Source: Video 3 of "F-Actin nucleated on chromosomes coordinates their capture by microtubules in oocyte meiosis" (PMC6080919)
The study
The authors film chromosomes in living oocytes of the starfish Patiria miniata as they enter meiosis, and test what actin filaments and microtubules do in bringing chromosomes from the large nucleus (about 70 µm) to the animal pole, where the first meiotic spindle forms.

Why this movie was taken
It compares chromosome motion in a control oocyte (left, labelled DMSO) and an oocyte treated with Latrunculin B, which depolymerises actin filaments (right, labelled Lat B). Drug or solvent was added just after nuclear envelope breakdown began. Chromosomes are labelled with H2B-3mEGFP (cyan); actin and microtubules are not labelled. The source is 3D confocal imaging of the nuclear region; the display is probably a projection. Stacks in this kind of experiment were taken about every 3 s, but the interval of this file is not confirmed. No clock, scale bar or animal pole mark is visible in the frames supplied.

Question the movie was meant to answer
How do chromosomes move over time, and where do they end up, with and without intact actin filaments?

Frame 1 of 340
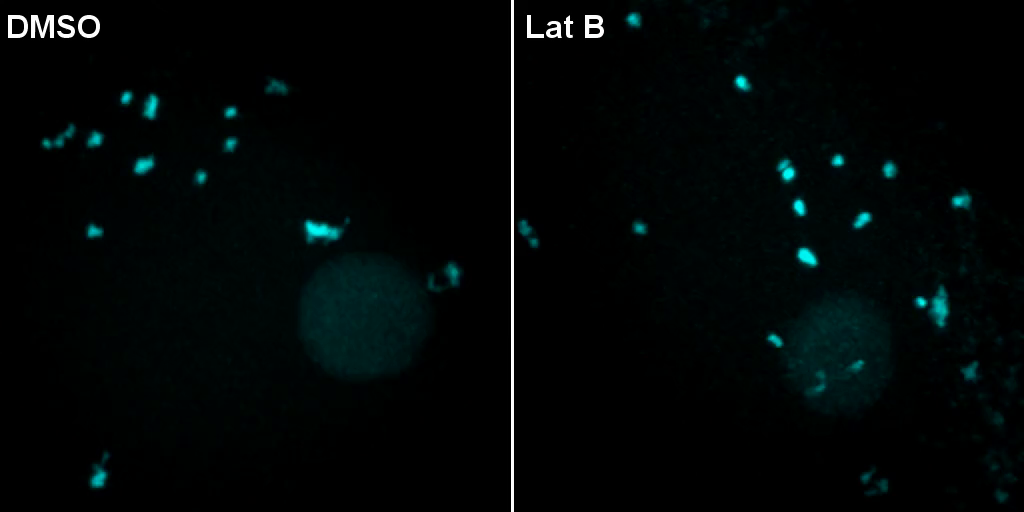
Each oocyte is leaving its long prophase I arrest, and its condensed chromosomes, presumably paired homologues (bivalents), must be gathered from a nucleus about 70 µm wide onto a small spindle at the animal pole. Earlier work in starfish oocytes showed that microtubules from the centrosomes at that pole reach only about 30–40 µm, too short to capture the farthest chromosomes. After envelope breakdown, an actin filament network fills the former nucleus and contracts, carrying chromosomes into microtubule range. Latrunculin B sequesters actin monomers and so depolymerises these filaments, which should separate the actin-driven step from capture and transport along microtubules.

Neither oocyte has gathered its chromosomes yet. In the DMSO oocyte, H2B marks compact or irregular clumps, several loosely grouped on one side and others far away, including one isolated at the opposite edge. The Lat B oocyte is similarly dispersed, so both start with a comparable transport problem. The large, faint sphere in each is probably the nucleolus, holding some H2B and still intact, which fits a stage soon after breakdown began. Some chromosomes lie beside it or overlap it, though a projection cannot show whether they touch. With no pole marked, direction must be judged from where chromosomes converge.

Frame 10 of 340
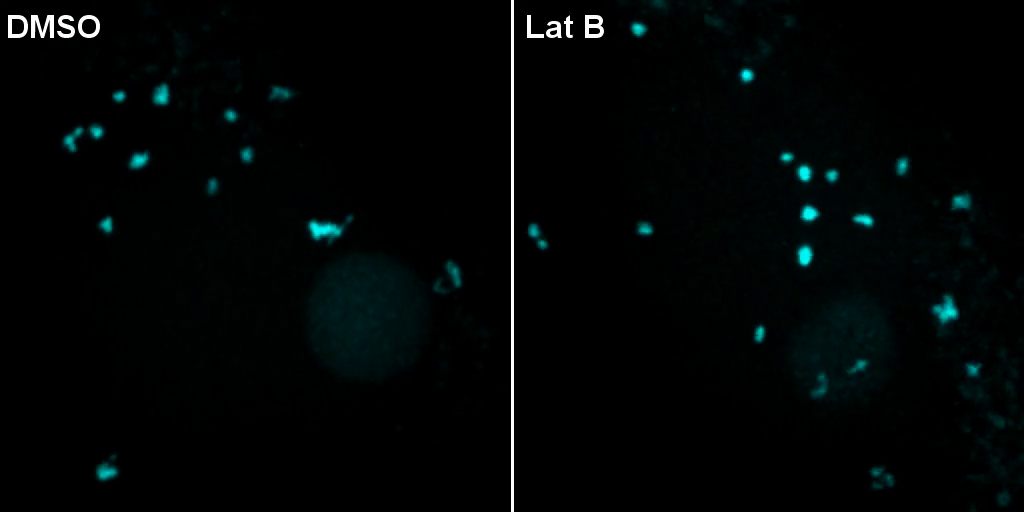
Both oocytes are losing the barrier between nucleus and cytoplasm: the faint H2B haze filling each former nucleus falls by about two thirds in DMSO and by a third to a half in Lat B, as soluble H2B mixes away after envelope breakdown. The presumed nucleoli also fade, more strongly in the Lat B oocyte, fitting their disassembly as meiosis resumes, although a change in focal depth could contribute. Neither oocyte shows clear chromosome gathering yet.

In the DMSO oocyte, chromosomes far out on one side and the isolated one at the opposite edge creep steadily inward, while those beside the nucleolus barely move. This could be the start of actin network contraction. However, a few outer chromosomes in the Lat B oocyte also shift slightly inward, so collapse of the nuclear region could explain it, as could actin not yet depolymerised; earlier work describes such collapse motions as contraction begins (PMC5788506).

More centrally, Lat B chromosomes turn and move in differing directions: an elongated one rotates, a close pair separates, and one drifts away from the nucleolus. A small chromosome also approaches a larger clump and can no longer be resolved from it. Such uncoordinated motion probably reflects diffusion or local flow, rather than transport toward one pole.

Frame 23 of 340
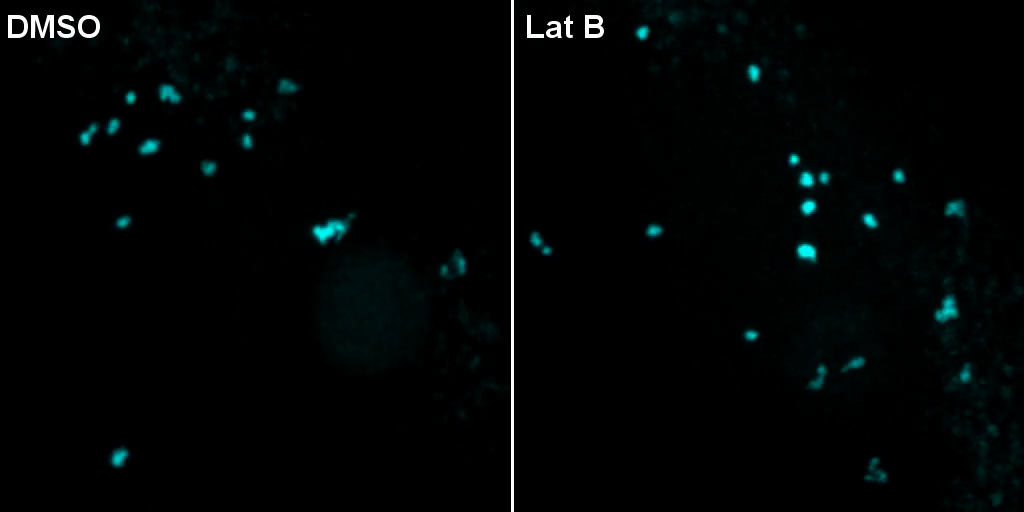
Both oocytes now begin to draw their chromosomes together, and at nearly the same modest pace, about 2.5% closer over the interval. In DMSO, much of the motion is a shift shared by most chromosomes, including the outer flank and the isolated one, which could be drift of the whole oocyte. Once that is set aside, chromosomes far apart still approach each other, as expected if an actin network is starting to contract. Some neighbours wobble or close up on each other, so the motion is not perfectly uniform.

The Lat B oocyte converges just as much: several peripheral chromosomes edge inward from opposite sides, while central ones shift in differing directions. Collapse of the nuclear region or actin not yet depolymerised could explain this, so the drug has not yet separated the two oocytes.

Granular cytoplasmic signal thickens along one side of both nuclear regions. In another recording from this study such granules lie between the nuclear region and the cortex, so this is probably the cortical side, where the animal pole would be expected. The presumed nucleoli keep disassembling: the DMSO one is about half as bright and slightly smaller, and the Lat B one has almost disappeared, so actin depolymerisation has not blocked this step.

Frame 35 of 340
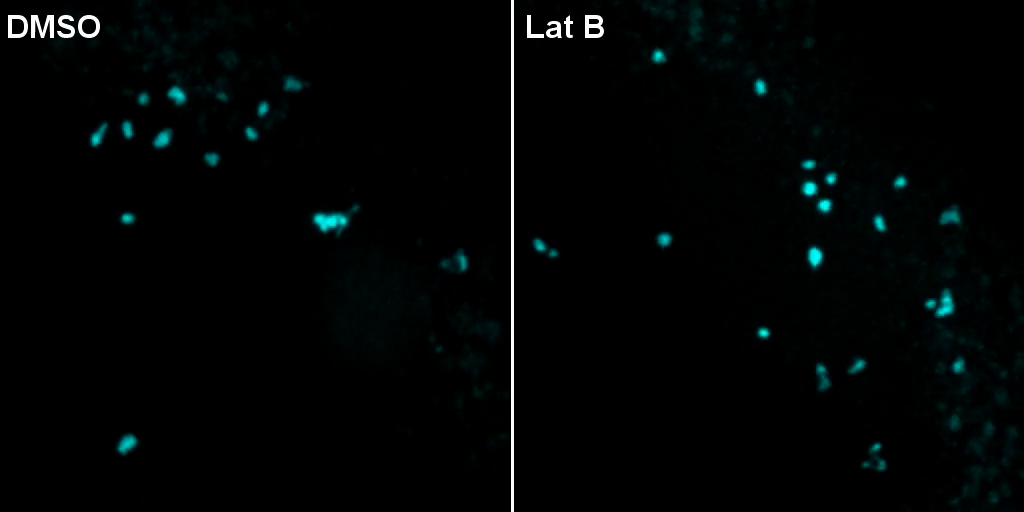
The DMSO oocyte keeps drawing its chromosomes together at a slow, steady pace, which fits a contracting actin network more than sudden capture by microtubules. The outer-flank chromosomes travel inward, the isolated one approaches diagonally, and the clump beside the nucleolus moves slightly away from it toward the main group. The convergence point is therefore not the nucleolus itself.

The Lat B oocyte converges at least as strongly. Its peripheral chromosomes move inward from opposite sides, mostly by distances similar to those in DMSO, but one outlying chromosome near the granular side goes clearly farther. Shrinkage of the nuclear region, incompletely depolymerised actin or early microtubule pulling could each explain this. An existing actin network is a real candidate: acute latrunculin made it contract about three times faster in other starfish oocytes (PMC5788506). Central chromosomes still rearrange individually, and a small body separates from a larger clump, probably a distinct chromosome that had overlapped it.

The DMSO nucleolus has nearly faded, so its disassembly is approaching completion. Neither oocyte has assembled a chromosome array yet.

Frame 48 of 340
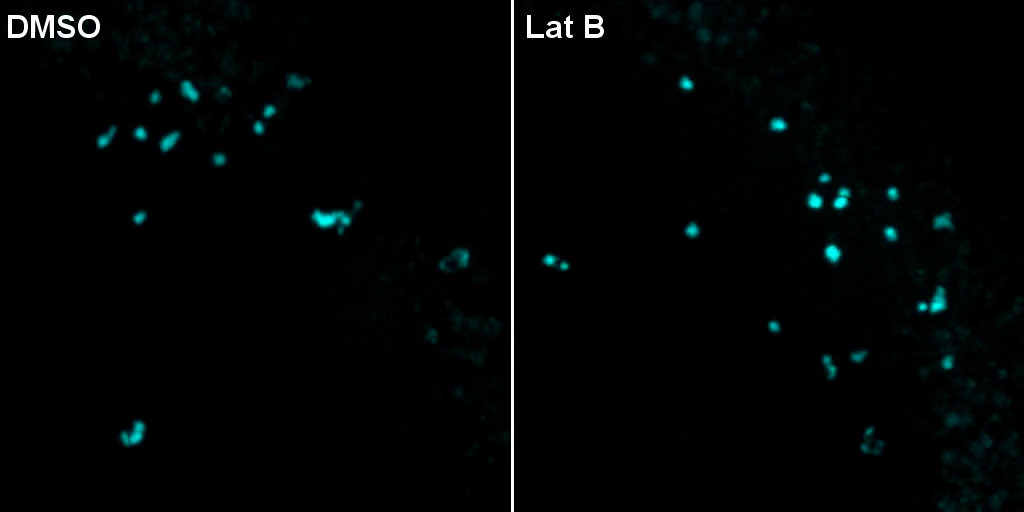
The Lat B oocyte now pulls its scattered chromosomes inward faster than the control, from all sides at once. Its set converges by about 10% over the interval against about 3% in DMSO, and several peripheral chromosomes move more than twice as far as any there. Late in the interval nearly every distant chromosome moves inward together, although not all keep step: one advances most early and then slows, while its neighbour makes most of its move later. Central chromosomes still reshuffle.

Such position-graded convergence is what a contracting network does, so residual actin is a strong candidate: in other starfish oocytes, acute latrunculin speeds contraction of the existing network as its filaments disassemble (PMC5788506). Collapse of the nuclear region or cytoplasmic flow could contribute. Microtubule capture is less likely, because the chromosomes converge on the middle of the set rather than on the probable cortical side.

The DMSO oocyte keeps pulling in its chromosomes slowly and smoothly: the outer-flank group and the isolated chromosome still advance inward, while the large clump and the far-side chromosome barely move. This still fits an intact contracting network. The nucleolus is almost undetectable, so its disassembly is nearly complete.

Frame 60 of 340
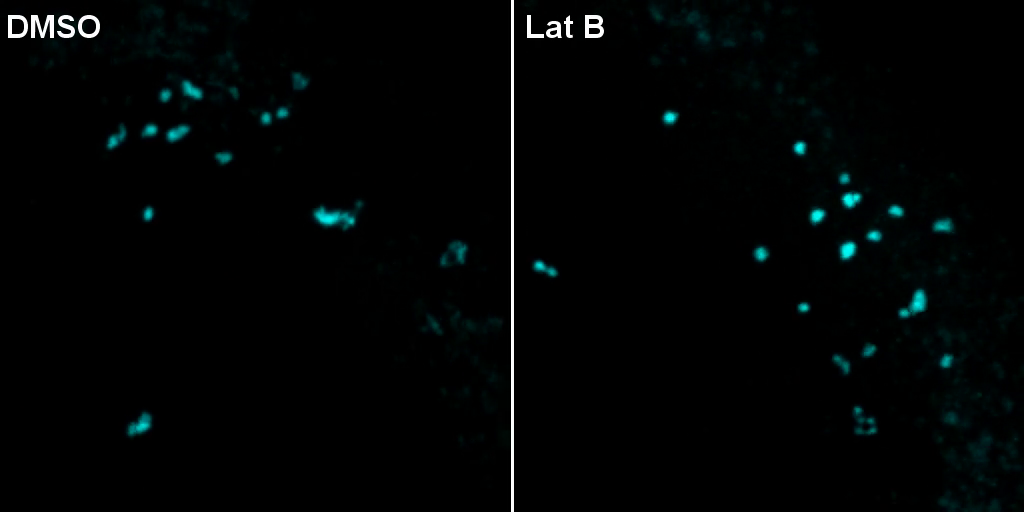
The DMSO oocyte keeps drawing its chromosomes in slowly and together. The outer-flank group and the isolated chromosome shift by similar small distances, while the large clump moves only slightly and neighbours largely keep their spacing. This is what chromosomes embedded in a contracting actin network would do.

The Lat B oocyte still converges more than the control, but its inward movement breaks up. One peripheral chromosome covers several times the DMSO distance toward the central group, in two fast spurts separated by slow drift. Others close in from different sides at different rates, but the outermost pair drifts away before stalling, and another distant chromosome moves partly sideways. Uniform collapse no longer describes this. A residual actin network that is tearing into pieces as it disassembles would pull some chromosomes and release others. In another recording from this study with F-actin labelled, the network left after Lat B shrank into a central clump among the chromosomes and then vanished. Intermittent microtubule capture is possible, since microtubules are unlabelled, but the fast chromosome heads for the middle of the set rather than the probable cortical side. Neither oocyte has formed a spindle-like array.

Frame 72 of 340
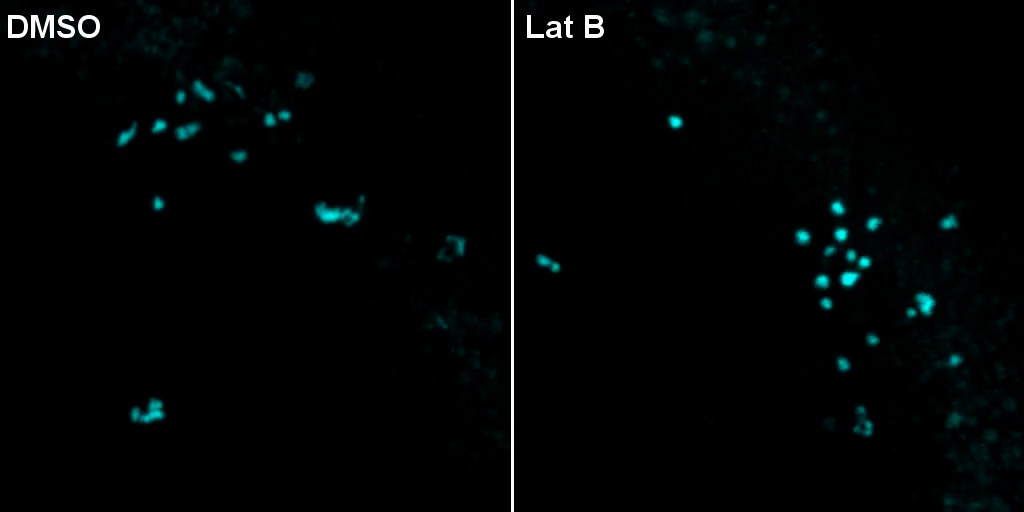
The Lat B oocyte now crowds part of its chromosome set into a central group while leaving the rest behind. Two outlying chromosomes approach from different sides, covering roughly four times the distance of those in DMSO, while several central chromosomes that had been jostling shift the same way as one batch. One incomer passes so close to a neighbour that I cannot tell them apart afterwards. The two farthest bodies and several on the opposite flank barely move.

The central batch moves inward, away from the granular, probably cortical side, so this is a poor match for pulling toward centrosomes at the animal pole. A remnant of the actin network collapsing locally, or flow, fits the direction better, although depth is hidden and neither filament is labelled. The set no longer converges in a position-graded way, as expected if any remaining network has lost its connections to the outer chromosomes.

The DMSO oocyte continues its slow, coordinated gathering: the outer-flank group and the isolated chromosome creep inward by similar amounts, while the large clump hardly moves. That still fits actin contraction, with no fast spurts yet to suggest microtubule capture.

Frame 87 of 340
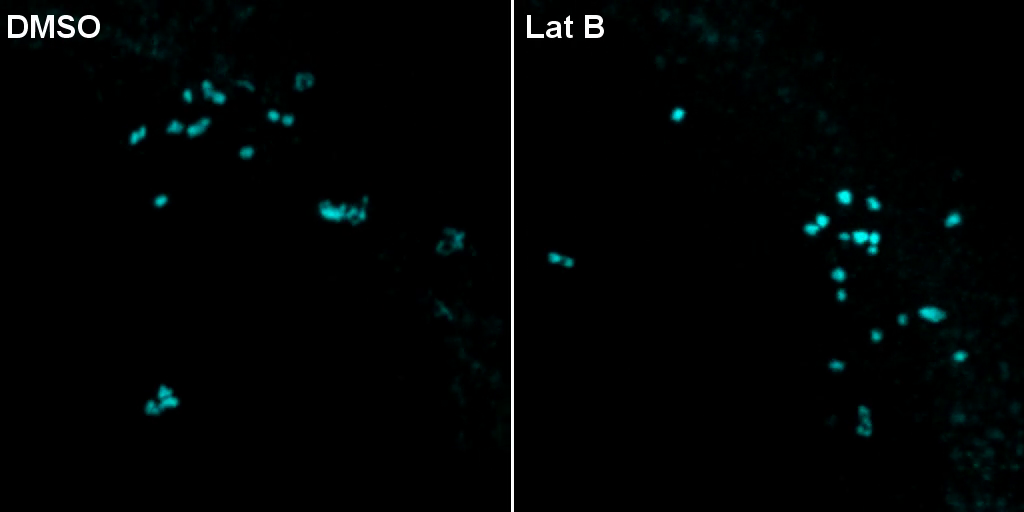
The Lat B oocyte stops converging on its middle and begins to shift its central group toward the granular, probably cortical side. Last note's compact group was therefore not its end point. One bright body creeps, then makes a fast late run and draws level with smaller neighbours, travelling about twice as far as any DMSO chromosome. Two bodies that began near it lag. Separate runs that share a direction toward the likely pole are what microtubule capture would produce, and the earlier inward collapse does not explain them. Local flow remains possible.

Several opposite-flank bodies barely move, and the large clump there shifts slightly away from the group, so the inward pull on that side has ended. A distant single chromosome moves inward, then returns, so it gains little, as expected of uncaptured drift. The outermost pair creeps inward, perhaps carried by residual flow.

The DMSO oocyte continues its slow, smooth gathering: the isolated clump and outer-flank group advance similarly while the large clump moves less. That still fits actin contraction, with no clear microtubule phase yet.

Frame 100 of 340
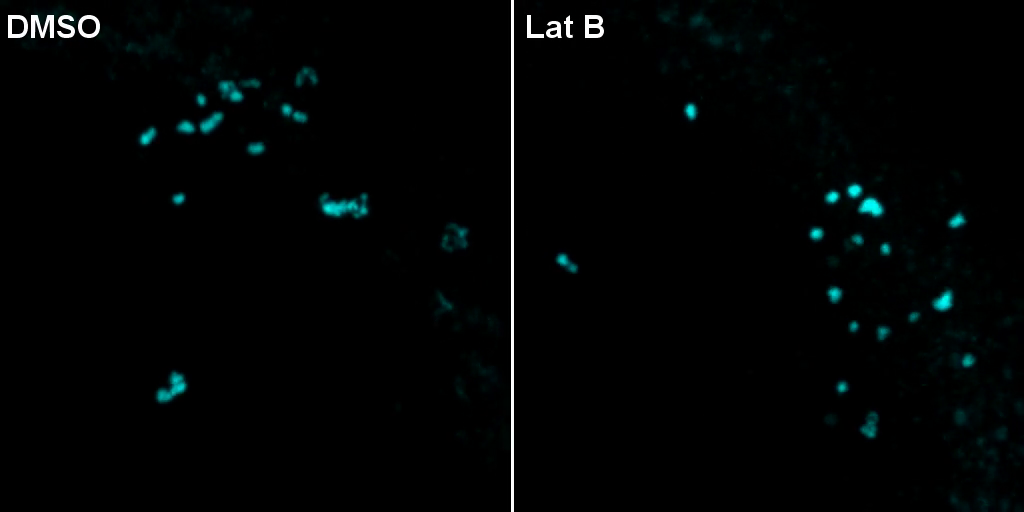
The Lat B oocyte now splits its loose central group. Two chromosomes run toward others at the leading side, and by the end three bodies there can no longer be resolved, though they may overlap only in projection. The larger runner covers about twice the farthest DMSO distance. A small chromosome that began beside them is left behind and drifts sideways.

Three chromosomes behind the group move the opposite way, one of them steadily at first before slowing. The shared direction I described last time therefore holds only for some chromosomes. Microtubules probably still pull the leading few toward one site, while the retreating ones may be uncaptured and carried by flow; attachment to a second centrosome's microtubules is also possible. The outermost pair barely advances, consistent with lying beyond microtubule reach.

The DMSO oocyte keeps gathering smoothly. Outer-flank chromosomes and the isolated clump advance together while the large clump and far-side chromosomes barely move, as expected from continuing actin contraction. Fast individual runs are still absent.

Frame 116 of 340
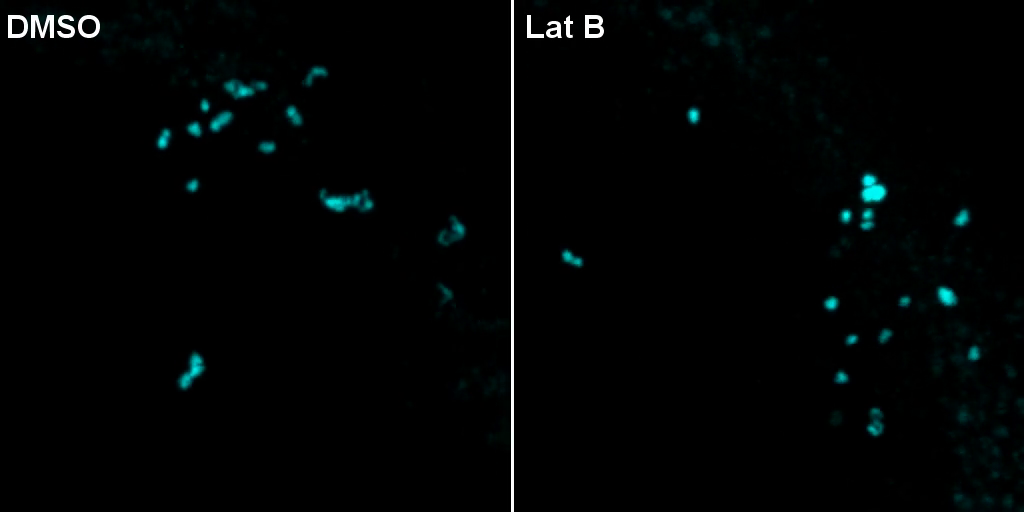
The Lat B oocyte gathers its leading chromosomes into a tighter cluster, fed by recruits arriving one after another. Two neighbours first close onto the bright clump, where overlap hides one of them. Two dimmer chromosomes then draw together and advance behind it, and a third flanking one follows. So chromosomes lagging behind this group can still be recruited, as expected if growing microtubules capture them at different times, although local inflow remains possible.

Two of the retreating chromosomes creep farther away, widening the gap to the cluster. Another behind them advances, so flow in a single direction cannot explain both. The outermost bodies gain little, consistent with lying out of reach.

The DMSO oocyte draws in its isolated clump smoothly, now almost as far as the Lat B recruits, while the outer flank advances less and the large clump hardly moves. The contrast is therefore less in distance than in pattern: position-graded gathering of distant chromosomes, probably by actin contraction, against selective recruitment without it.

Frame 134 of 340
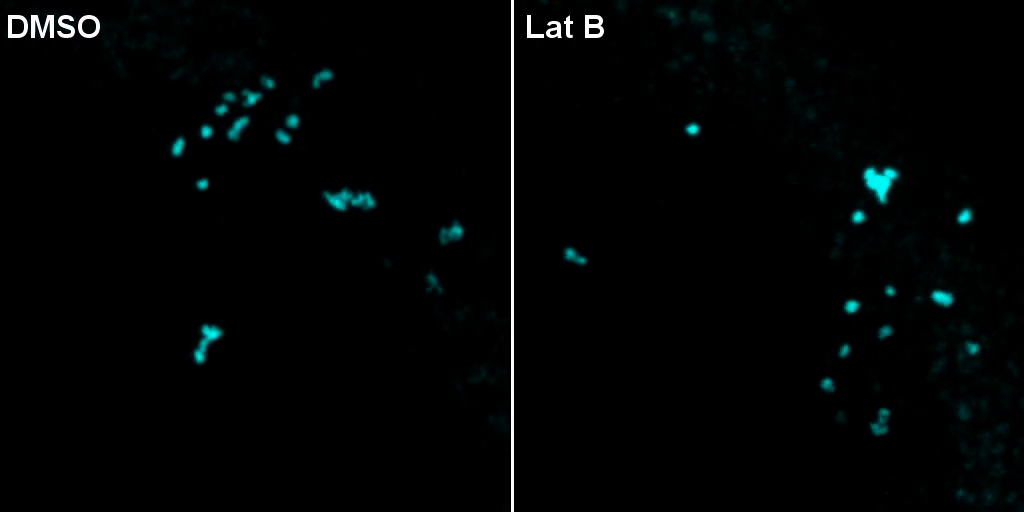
The Lat B oocyte completes recruitment of the two dimmer trailing chromosomes: the nearer joins the bright cluster first and the other follows, until neither can be resolved separately. The cluster then rearranges into a compact, lobed mass, as expected if microtubules pull several chromosomes toward a shared site, although overlap in projection may exaggerate its compactness. The flanking chromosome I had counted as a recruit falls back, then slips sideways beneath the cluster with almost no net approach, so its capture was claimed too early. Beyond the gap, some bodies retreat and others move sideways or inward. The distant single chromosome goes out and back, so these probably drift uncaptured.

The DMSO oocyte carries its isolated clump inward about as far as the last Lat B recruit, but smoothly. The outer flank advances less, while the large clump stays nearly still. One far-side chromosome now moves inward too. A clump in the main group resolves into separate bodies, so gathering is not yet tight packing. Position-graded actin contraction still fits best.

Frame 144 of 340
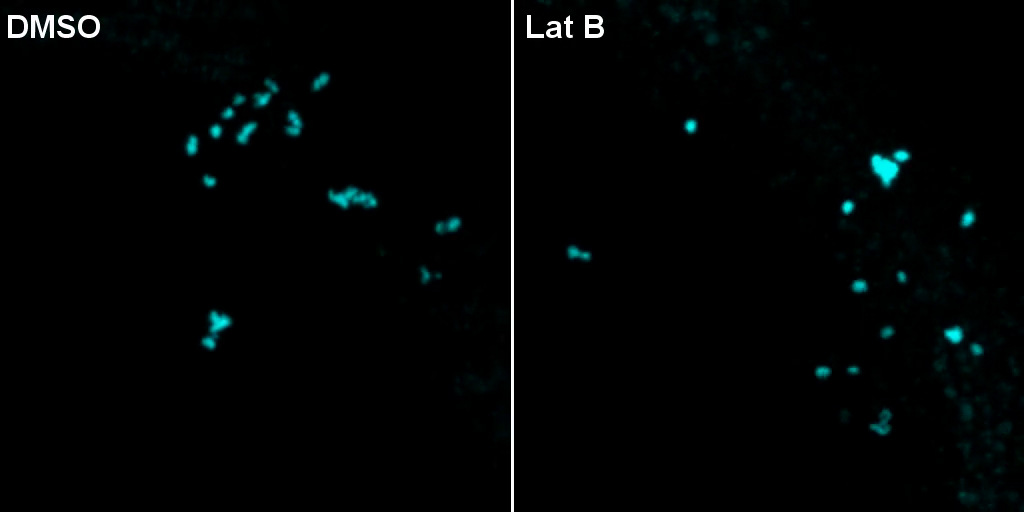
The Lat B oocyte keeps its recruited cluster together while it advances slowly as a whole, with one lobe edging ahead and now nearly separate, as if microtubules pull the chromosomes individually toward a pole ahead. Two bodies behind the gap now follow at a similar pace, so late capture may be extending to them, although local flow could carry them too. The flanking chromosome slips sideways and ends farther from the cluster, which supports withdrawing its capture.

The opposite-flank clump retreats fastest, mostly in an early spurt, and nears another body at the nuclear margin. A small chromosome also retreats while its neighbours stay put or advance, so no uniform flow explains this; uncaptured drift or attachment to other microtubules could. The distant single chromosome again goes out and back, and the outermost pair barely gains.

The DMSO oocyte draws chromosomes inward from every side. The isolated clump folds more compactly as it advances, the outer flank follows, and now both far-side bodies move in while the large clump stays nearly still. That convergence strengthens the case for actin contraction over whole-oocyte drift.

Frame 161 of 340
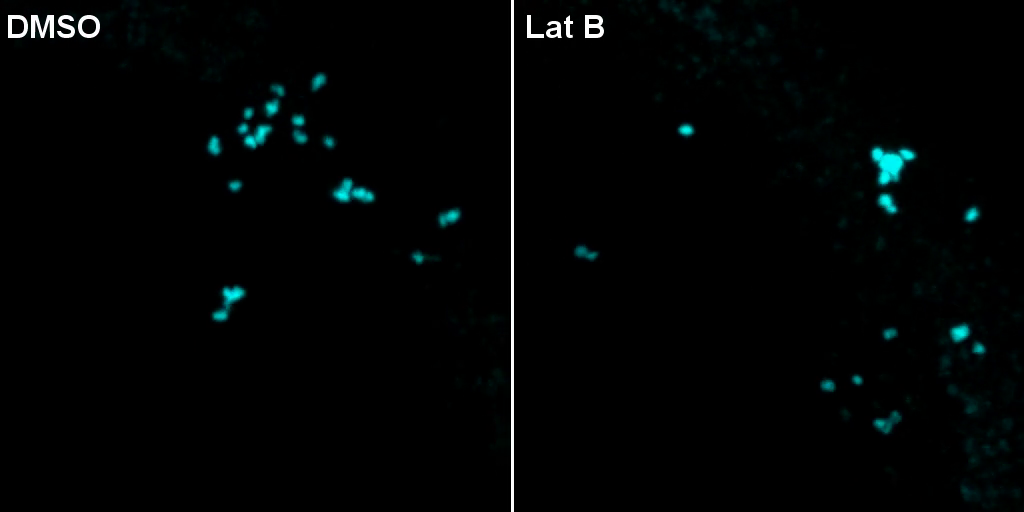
Without intact actin filaments, the Lat B oocyte recruits three more chromosomes, in sequence. The flanking one, whose capture I withdrew, first hesitates, then runs into the cluster and merges with its near edge, so it was delayed rather than lost. The two bodies behind the gap then draw together and accelerate, ending just short of the cluster after travelling nearly three times as far as the DMSO isolated clump. A chromosome just behind them stays put, and the opposite-flank and outermost bodies barely gain or retreat. Staggered runs beside stationary neighbours favour individual microtubule capture over flow. If the nucleus is about 70 µm wide, the recruits began within about 22 µm of the cluster in projection, whereas all but one of the bodies left behind lie at least 29 µm away. That fits limited microtubule reach; the exception, about 16 µm away, may lie deeper or be unattached.

The DMSO oocyte keeps gathering smoothly: isolated clump and outer flank advance, and flank chromosomes close up on inner ones. However, two bodies make short hops: one quickly leaves a main-group clump toward the large clump, then slows, and an inner-flank one then jumps to join a main-group pair. These could be early microtubule pulls, though overlapping chromosomes may simply separate or cross, so actin contraction still best explains the overall pattern.

